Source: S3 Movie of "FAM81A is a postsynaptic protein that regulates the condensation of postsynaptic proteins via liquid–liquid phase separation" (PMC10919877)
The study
The authors compare many published protein lists of the postsynaptic density, the protein-rich layer beneath the receiving membrane of excitatory synapses. They pick a little-studied protein, FAM81A, and examine where it is found, what it binds and how it behaves in neurons, in non-neuronal cells and as purified protein.

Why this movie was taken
It belongs to the live imaging of FAM81A in HEK293T cells, a human cell line that makes hardly any synaptic proteins. The cells were transfected with FAM81A-GFP, so brightness (shown in grey) reports where the tagged protein is. No drug treatment is stated. This is a small single-panel close-up, 100 by 100 pixels. Images were taken every 5 s with a 60x objective at 37°C; each is a maximum projection of 3 planes 1 µm apart. The printed counter runs from 0 to 595, without a unit; given the 5 s interval it is most likely seconds. No scale bar is visible in the frames checked.

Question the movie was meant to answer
How do the FAM81A-GFP structures of different sizes behave over several minutes, in shape, position and brightness?

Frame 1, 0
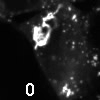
FAM81A-GFP in this HEK293T cell sits in assemblies of very different sizes, with only a faint diffuse pool in the cytoplasm between them. FAM81A is normally found in the postsynaptic density, where scaffold proteins hold receptors and signalling enzymes together through many weak contacts. Because HEK293T cells make hardly any synaptic partners, assemblies here probably reflect FAM81A's own tendency to self-associate, perhaps through predicted coiled-coil regions, although overexpression or binding to host membranes or cytoskeleton could contribute.

The largest assembly, near the cell edge, is a branched, looped body that surrounds dark, FAM81A-poor spaces and extends thin tails from both ends. A smaller irregular cluster lies deeper in the same cytoplasm, and many compact puncta are scattered around, some paired or grouped. A simple liquid drop would round up under surface tension, so the large body is either stiff and gel-like, held out of shape by something it adheres to, or made of smaller units not yet fused. Its core is saturated, and the projection could superimpose separate strands, so its internal density is uncertain.

One frame cannot separate these options. The movie tests whether the assemblies move, fuse, reshape or exchange protein over about ten minutes.

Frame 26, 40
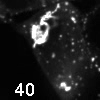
FAM81A-GFP behaves differently according to assembly size: the small assemblies roam while the largest holds its architecture. Over 40 s many puncta change position and spacing, yet the large body keeps its loop, enclosed dark spaces and both tails, with only a slight shift toward the cell edge and small changes in its upper arm. That persistence argues against a freely flowing drop and favours a stiff or scaffolded network, although 40 s is too short to exclude slow relaxation.

The deeper cluster is more pliable: its ragged outline becomes two compact lobes that still touch without rounding into one. This could be local coalescence, or separate units rotating and packing together. Near the upper cell margin, a bright punctum and its small neighbour repeatedly close up and separate, so contact alone does not ensure fusion. Puncta probably move by diffusion, cytoplasmic flow or transport on host structures; brightening of some may only reflect entry into the imaged planes.

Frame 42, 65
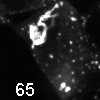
The large FAM81A-GFP assembly keeps its loop and core pattern but bends at its thin parts, as a flexible, solid-like network would. Its crooked upper tail gradually straightens, and the fainter side branch swings toward the cell top and sharpens, perhaps partly by entering focus. Tension from cytoskeleton or cytoplasmic flow could cause this. Nearby puncta and the adjacent cell margin shift the same way while the deeper cluster barely moves, so the body's drift toward the edge, noted earlier, is probably mostly local cell movement.

Among the small assemblies, two stacked mid-cytoplasmic puncta close up by about 50 s and then appear as one brighter punctum. This fits fusion, although tight contact or overlap in the projection could look the same. The deeper cluster's two lobes press together, then stand farther apart beside a smaller third unit, which weakens the idea that they were coalescing. Size alone may not decide fusion; internal stiffness or surface adhesion could also matter.

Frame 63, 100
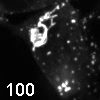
The large FAM81A-GFP assembly proves to be a more extensive network than it first seemed: a thin strand links its side branch to the ring, enclosing a second dark space. That strand was already faintly present and sharpens, with a short spur, mostly between 90 and 100. The core's inner gaps also become crisper, so a focus change probably contributes more than new assembly. The body shifts slightly but keeps its architecture, which further favours a cohesive, slowly relaxing or scaffolded material.

The deeper cluster becomes more divided. Its small third unit brightens, then further puncta appear beside it from about 80, and by 100 several bright lobes touch without rounding up. This looks like accumulation without fusion, although some units may have risen into the imaged planes.

An elongated mid-cytoplasmic punctum also turns without rounding. In contrast, the bright punctum near the upper cell margin goes from tailed and forked to compact, consistent with local coalescence, or with a neighbour moving off.

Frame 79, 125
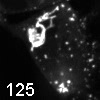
FAM81A-GFP assemblies keep touching and separating without merging into smooth drops, which points to weak adhesion between internally stiff units. In the deeper cluster, most lobes pack into a tighter but still ragged clump. One unit, apparently its upper lobe, stands apart from about 110 and looks compact by 125. A punctum on the cluster's other side brightens, dims and brightens again, more like movement through the imaged planes than steady protein recruitment.

Near the upper margin, the compact punctum becomes elongated from about 110 and stays so, with a small neighbour beside it. This weakens the earlier coalescence reading: it may be two units seen end-on, or an elongated body turning. The mid-cytoplasmic punctum likewise swings its long axis without rounding.

The large network retains both dark spaces while drifting outward with the cell edge and nearby puncta, so it is probably carried along. Its linking strand persists but dims, and its spur blurs, supporting a focus effect in their earlier sharpening.

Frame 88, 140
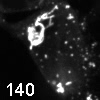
Small FAM81A-GFP assemblies are still meeting and sticking, but their joined shapes stay lumpy. At the upper cell margin, the elongated punctum and its small neighbour draw together by about 135 and form a knobbed body by 140. Two puncta closer to the cell top also close up, becoming one oblong spot between 135 and 140. Adhesion would explain both, but earlier contacts reopened, so fusion is unproven.

The deeper cluster tightens from several ragged lobes into two thick ones that still meet at a notch. The unit beside it, nearly round until 130, becomes rod-like by 140. A relaxed liquid drop would not elongate by itself, so this is probably a rod turning sideways or a pair including the tiny punctum beneath it. On the cluster's other side, a punctum blurs into a dim haze, more like leaving focus than dissolving.

The large network keeps both enclosed spaces and its linking strand while drifting slightly toward the cell top and outer edge. Its spur sharpens again, as a focus effect would predict.

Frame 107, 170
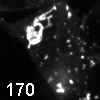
Small FAM81A-GFP assemblies keep making contacts that reopen. At the upper cell margin, the oblong spot near the cell top shows separate puncta again at 145, so its closing-up at 140 was probably contact or overlap, not completed fusion. These puncta crowd against the knobbed body through 150-165, yet by 170 two compact, elongated bodies stand apart. Units may have been exchanged or merged within each body, but the whole group did not coalesce.

Rotation explains much of the shape change elsewhere. The mid-cytoplasmic punctum swings its long axis through horizontal without rounding, and the rod beside the deeper cluster shortens, then lengthens on a new tilt, as a stiff particle turning would. The cluster itself opens into three touching lobes, then a lobe above a knobbed bar. The neighbouring haze sharpens and shifts, supporting focus loss over dissolution.

The large network drifts outward with the cell edge, its enclosed spaces and linking strand intact.

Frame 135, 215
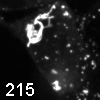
The large FAM81A-GFP network flexes without relaxing. Its side spur swings round, mostly between 190 and 205, and its upper tail, which straightened earlier, is kinked and steeper by 215, while both enclosed spaces and the linking strand survive. A liquid strand under surface tension should shorten and thicken. Reversible bending instead suggests a springy, cohesive material pushed by the surrounding cytoplasm or cytoskeleton.

Among the small assemblies, two stacked mid-cytoplasmic puncta approach after 180, touch by 190 and remain joined as one oblong body through 215. This is a good candidate for stable adhesion or slow fusion, although it has not rounded. At the upper margin, the two bodies meet around 190-200 and part again, the lower one becoming lumpy. The mid-cytoplasmic rod keeps turning, passing through upright.

Beside the deeper, still lobed cluster, the bright rod fades from about 180. On the other side there are two hazes by now; they appear to draw together by 210, and one sharp, elongated body stands there at 215. Movement through the imaged planes probably explains the fading and the sharpening better than dissolution and new assembly, but the two hazy bodies may also have joined.

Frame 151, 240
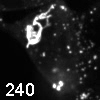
The deeper FAM81A-GFP cluster comes apart into compact units, the clearest evidence so far that its lobes had adhered without fusing. Its lobe-on-bar shape holds until 225, tilts by 230 and opens into three lobes at 235. By 240 one stands clear across a dark gap while the other two still touch at a notch. A fully merged drop would be unlikely to split like this without strong force, so weak contacts were probably pulled open by cytoplasmic motion, although separation in depth hidden by the projection could contribute. A touching pair farther across the cytoplasm likewise separates after 215.

At the upper margin, the two bodies instead close up by 225 and stay together to 240, changing outline but still lobed, so this is adhesion or incomplete fusion.

The mid-cytoplasmic rod turns upright again, and the elongated body beside the deeper cluster blurs, probably leaving focus. The large network tilts and flexes slightly, keeping its enclosed spaces and linking strand.

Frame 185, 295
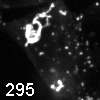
Small FAM81A-GFP assemblies behave as persistent particles that tumble and hinge rather than relax. The mid-cytoplasmic rod looks nearly round at 250-255, but is a rod again by 265, swings its axis and appears slightly bent at 295. A liquid rod that had rounded would not spontaneously re-elongate, so the round phase was probably an end-on view.

The deeper cluster stays divided. Its three units regroup into a shallow V at 250-255, then by 295 one lobe still stands apart while the others form an angular, spurred body. Thermal motion or cytoplasmic flow probably pivots units held by weak contacts.

At the upper margin, the joined body changes repeatedly: a lobed clump at 245, compact at 250, then drawn out beside a small punctum at 255-265. It dims from about 255 and is faintest at 275, returns as a rod by 285, and by 295 is bent, with most of its earlier signal back. Loss and recovery over about 40 s fit a tilt or excursion out of focus better than dissolution and reassembly; the bend shows that the joined units still have not rounded.

The large network keeps its enclosed spaces and linking strand, with only slight flexing and outward drift.

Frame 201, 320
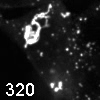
Medium-sized FAM81A-GFP assemblies bend at fixed joints, behaving like short chains of compact units. The bent body at the upper margin opens into a nearly straight rod by 305-310, then folds again to a U by 315 and a wide V by 320, with two distinct arms. Rotation in depth could mimic some of this, but the body has stayed together since about 225 without rounding, so its junction is probably durable yet flexible.

In the deeper cluster, the angular body resolves from about 310 into a round lobe and an upright, spurred rod meeting at a narrow neck, while the third unit stays apart. The units the earlier notes saw regroup had therefore remained distinct. The mid-cytoplasmic rod swings upright by 310, most of a quarter turn in 15 s, quick enough for thermal tumbling or local flow.

The large network turns only slightly. Its upper tail kinks more steeply near the tip, but both enclosed spaces and the linking strand persist, which still suggests elastic flexing.

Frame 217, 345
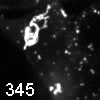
FAM81A-GFP units at the upper margin unfold, then turn as one. The V-shaped body is a straight rod by 325, then stays straight while swinging steadily from nearly horizontal to steep by 345. At 325-335 the rod is about 12-15% longer than the V was wide, close to the V's length followed along its two arms, as expected if a hinged chain opens out. That supports a flexible joint, although a rigid V tilted in depth at 320 could also have looked too narrow. Either way, the body still has not contracted into a drop.

In the deeper cluster, the round lobe and spurred rod draw together, their neck becoming less distinct until they form one forked body by 345, with the third unit still apart. Given the earlier reopenings, this is probably renewed packing rather than fusion.

A faint pair of puncta pivots from stacked to side by side by about 340, suggesting a weak tether or shared local flow. The large network shifts slightly down the cell with both enclosed spaces intact; its linking strand sharpens, probably through focus.

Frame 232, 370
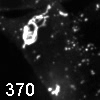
The FAM81A-GFP body at the upper margin rocks and then curves. Its tilt becomes shallow by 350 and steepens again by 360, so the steady swing noted earlier does not continue. By 365-370 it is a smooth arc of about the same length. This adds to the case for a flexible body, although a rigid arc rolling in and out of edge-on view would look the same.

The large network drifts outward while its thin side loop folds and begins to spring back. Its second enclosed space loses about half its apparent area in one step between 350 and 355 as the linking strand leans over, stays narrow to 365, and is widening again at 370. The thick ring keeps its width throughout, so thin strands probably yield elastically to local forces while the core resists; tilting of the loop in depth could exaggerate the change.

In the deeper cluster, the fork closes into an upright rod with a side lobe, and the third unit comes close to that lobe, still round and distinct. The mid-cytoplasmic rod flips its tilt between 360 and 370. The faint pair cannot be followed securely beyond about 355, leaving its tether unsupported.

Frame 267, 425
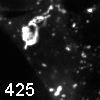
Small FAM81A-GFP assemblies gather into more compact bodies, adding to earlier lasting joins: the puncta that became single at about 55 and 190 had both stayed single for over two minutes. Across the cytoplasm from the large network, a side-by-side pair closes up by about 395 and stays joined to 425, and nearby a fuzzy group becomes a chain and then a single bright oblong body. Slow fusion would fit, but so would tight packing, with focus changes adding brightness. Neither body is fully round at 425.

In the deeper cluster, the upright rod and side lobe pack into a smoother, two-lobed thick rod by 405, while the third unit stays separate.

At the upper margin, the arc straightens and looks about a quarter shorter at 375-390, bends the other way by 395, then lengthens again to 400-410 and shows lobes joined by a neck. By 425 it is a dim, crooked chain, probably partly out of focus. This favours a flexible chain over a rigid arc; the shortening was not compaction.

The large network's second enclosed space stays partly reopened until about 415. The ring persists, but one wall broadens while the other thins, suggesting tilt, and the linking strand fades to haze by 425, so continuity there can no longer be confirmed.

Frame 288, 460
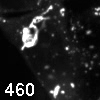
FAM81A-GFP contacts again prove reversible, this time even in the chain at the upper margin. The chain brightens into a straight rod by 445; at 450-455 a bright upper part and a smaller punctum stand apart across a clear dark gap; by 460 they meet again as a hook. Their combined signal stays close to that of the rod, so one part was probably detached and regained, though a thin, unseen link or tilt in depth cannot be excluded.

Across the cytoplasm from the large network, the bright oblong body that had formed from a fuzzy group gains small neighbours by 445, is an open ring of dim puncta at 455, and is a short dim body amid scattered puncta at 460. Weakly adhering units probably spread apart, although turning or focus loss could contribute. The joined pair near it instead stays a single compact body.

A bright body from the far upper side moves inward, mostly before 445, then dims, brightens and dims again, more like crossing the imaged planes than losing protein. Flow or transport could drive the movement.

In the deeper cluster, the round unit on the cell-edge side joins the rod by about 445 and remains as a side arm while the rod swings upright. The large network keeps its ring while its spur and lower tail pivot.

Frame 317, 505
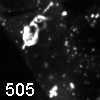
Units of FAM81A-GFP draw together in two places, but only one result looks compact. At the upper margin, the hook folds up between 465 and 475, carries a small notch or bump at 480-490, and is a smooth oval by 495-505. This is the best candidate so far for a chain coalescing, although a folded or end-on chain would look the same, as earlier round phases did.

In the deeper cluster, the last free unit closes in at 465 and joins by 475, making a cross that packs upright, then shows distinct lobes again by 505. Adhesion without rounding still explains this best. Farther across, a joined body opens into two units by 505, so contacts remain reversible, while a bright body drifts toward the upper margin and fades to haze, probably leaving focus.

The large network keeps its ring as its upper tail straightens. A faint curved strand again encloses the second space by 495-505, so its earlier fading was probably tilt or focus rather than breakage.

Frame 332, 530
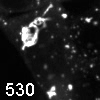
FAM81A-GFP units go on binding and pivoting, and one rejoined pair shows how reversible their contacts are. Across the cytoplasm from the large network, the body that had opened into two units closes up by 510, turns upright with both lobes distinct at 515-520, packs tightly at 525 and is a pointed, spurred body by 530. Nearby, a stacked pair of puncta swings side-on by 510 and merges into one brighter oblong spot only at 530, too recent to call fusion.

The upper-margin body stays compact throughout, which modestly supports coalescence, but its outline becomes lumpy again from 510. A tightly folded chain therefore remains likely, and it has not relaxed into a smooth drop.

In the deeper cluster, the upper lobe narrows to a thin neck at 520-525, then sits more broadly on its base, so its units are still distinct. The large network keeps its ring as its side loop folds, shrinking the second enclosed space, probably by flexing or tilting.

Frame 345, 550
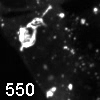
The thin side loop of the large FAM81A-GFP network folds onto the ring in one quick step, while the thick ring keeps its form. Between 535 and 540 the second enclosed space collapses to a narrow slit and the spur swings from pointing outward to pointing down the cell; both then hold to 550. A rapid snap followed by stillness fits a flexible strand pushed over by local force, or the loop tilting in depth, better than slow liquid retraction.

Across the cytoplasm, the pointed, spurred body opens into a lobed chain by 535, packs up, stands as two separate puncta at 545 and is one dimmer body at 550, so its contacts still reverse within seconds. In the deeper cluster, the base loses its side points and the upper lobe leans away, leaving two lobes at a notch.

The upper-margin body gains a tail as its small neighbour closes in, and is nearly round by 550 with only a nub. That modestly strengthens coalescence there, though an end-on view remains possible.

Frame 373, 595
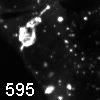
Over these last 45 s, two FAM81A-GFP bodies look more compact while the large network keeps its ring. The upper-margin body loses its nub but goes on changing outline: a tilted oval at 580-585, distinctly elongated at 590 and round at 595. One step separates the elongated and round outlines, so the round one is probably a tumbling body seen end-on rather than a relaxed drop. The body has not reopened into a chain since about 475, so both slow coalescence and tight packing remain possible.

In the deeper cluster, two lobes with a seam persist to 575, lose their notch in the single step to 580 and form a nearly smooth oblong body by 595. Total signal changes little, so both lobes are still there, packed together. Earlier joins there reopened and saturation could hide a seam, so fusion is unproven. Farther across, the body that was single at 550 is several puncta at 555.

The network's spur sharpens at 555 and is gone by 565, leaving a stubby side loop with mottled gaps. It probably folded against the loop or tilted out of focus, though retraction would look similar. Ring and tails persist.

Across ten minutes, size goes with behaviour: the large network flexes, whereas smaller units roam, adhere, separate and sometimes compact, suggesting cohesive, slowly relaxing assemblies.

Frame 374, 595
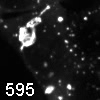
The FAM81A-GFP assemblies show no change here: the clock still reads 595, and every body keeps its place and outline, so this is the last time point repeated rather than evidence that the assemblies have come to rest.

The repeat adds no support for fusion. The round upper-margin body and the oblong deeper cluster still have no later time point to show whether they would stay compact or reopen, as earlier joins did. That matters most at the upper margin, where the body was elongated only one time point before. In the deeper cluster, one end still comes to a blunt corner, and saturation could hide a seam between adhering units.

The ten-minute reading stands: FAM81A probably forms cohesive material that relaxes slowly, if at all, in the large network. Whether protein moves in and out of these bodies remains open, because steady shape does not rule out molecular exchange; photobleaching recovery would test that.

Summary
FAM81A-GFP collects into assemblies in a HEK293T cell, which makes hardly any synaptic partners, so self-association probably drives much of this, although overexpression and host structures may contribute. Across 0-595 (probably seconds), the large network keeps its ring, core and both tails. It is carried nearly the width of its ring in the direction that the cell margins and deeper cluster also shift, so this is whole-cell or whole-field movement. Its thin side loop narrows by half at 355, partly reopens by 375-410, folds against the ring at 535-540 and is a stub by 565.

Smaller units roam, tumble, adhere and separate. Two pairs of small puncta become single spots, at about 55 and 190, and stay single for over two minutes. At the upper margin, units join at 225, bend like a chain, part at 450-455 and pack into a compact body by 475. The deeper cluster splits at 240, regroups from 445 to 475 and is one oblong body by 595. Other contacts reopen, as at 455-460 and 545.

Cohesive units that stick quickly but relax slowly would explain the larger bodies. The small joins could be true fusion, but are too close to the resolution limit to show rounding.

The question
Partly answered. The large network holds its ring and tails while flexing and drifting (0, 140, 320, 460, 595). Medium assemblies change most: they pivot, divide and pack, and two end compact (240, 320, 460, 595). Small puncta change position and spacing throughout; some joins last and others reopen.

Brightness is the weakest part of the answer. Several bodies dim and recover as if crossing the imaged planes. At the upper margin, signal summed over the units is much the same before and after they join at 225 and part at 450. Saturation, worst in the large core, hides gain or loss of protein elsewhere. Fusion is plausible for the small puncta and unproven at the upper margin and in the deeper cluster. The movie shows one close-up, so a general size rule needs more cells; in the paper's wider HEK293T movie most assemblies look like puncta, lumps and beaded rows, with no comparable ring network.

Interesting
1. *Compaction without lasting rounding.* Upper-margin units meet at 225 but look compact only from 475. Even then the body is elongated at 590 and round at 595, so the final roundness may be an end-on view. Purified droplets of four other kinds fused in about 0.03-1.8 s at 3 µm radius (PMC8514506). In simulations, condensates whose strong contacts form faster than they fuse arrest in non-spherical shapes, larger ones more readily (PMC8924231), which would fit the size trend here. Moderate confidence in slow relaxation, low in cause. Test: fast volumetric imaging of two-colour units to see whether they mix, with photobleaching recovery for each size class.

2. *A tail that resists retraction.* The network's thin upper tail lasts ten minutes with a bright knob at its tip (140, 320, 460, 595), and the knob comes no nearer the ring. Surface tension should shorten or bead a liquid thread, so a membrane, filament or solid core may support it. Moderate confidence in persistence, low in cause. Test: co-image membranes and cytoskeleton, depolymerise each filament type, or use correlative electron microscopy.

3. *A side loop that yields and partly recovers.* The second enclosed space halves at 355 while the ring keeps its width, partly reopens by 410, and is lost by 595. Recovery suggests an elastic strand; the later loss may be folding, remodelling or tilt. Low confidence. Test: unsaturated three-dimensional imaging, and cutting a strand by laser to measure recoil.

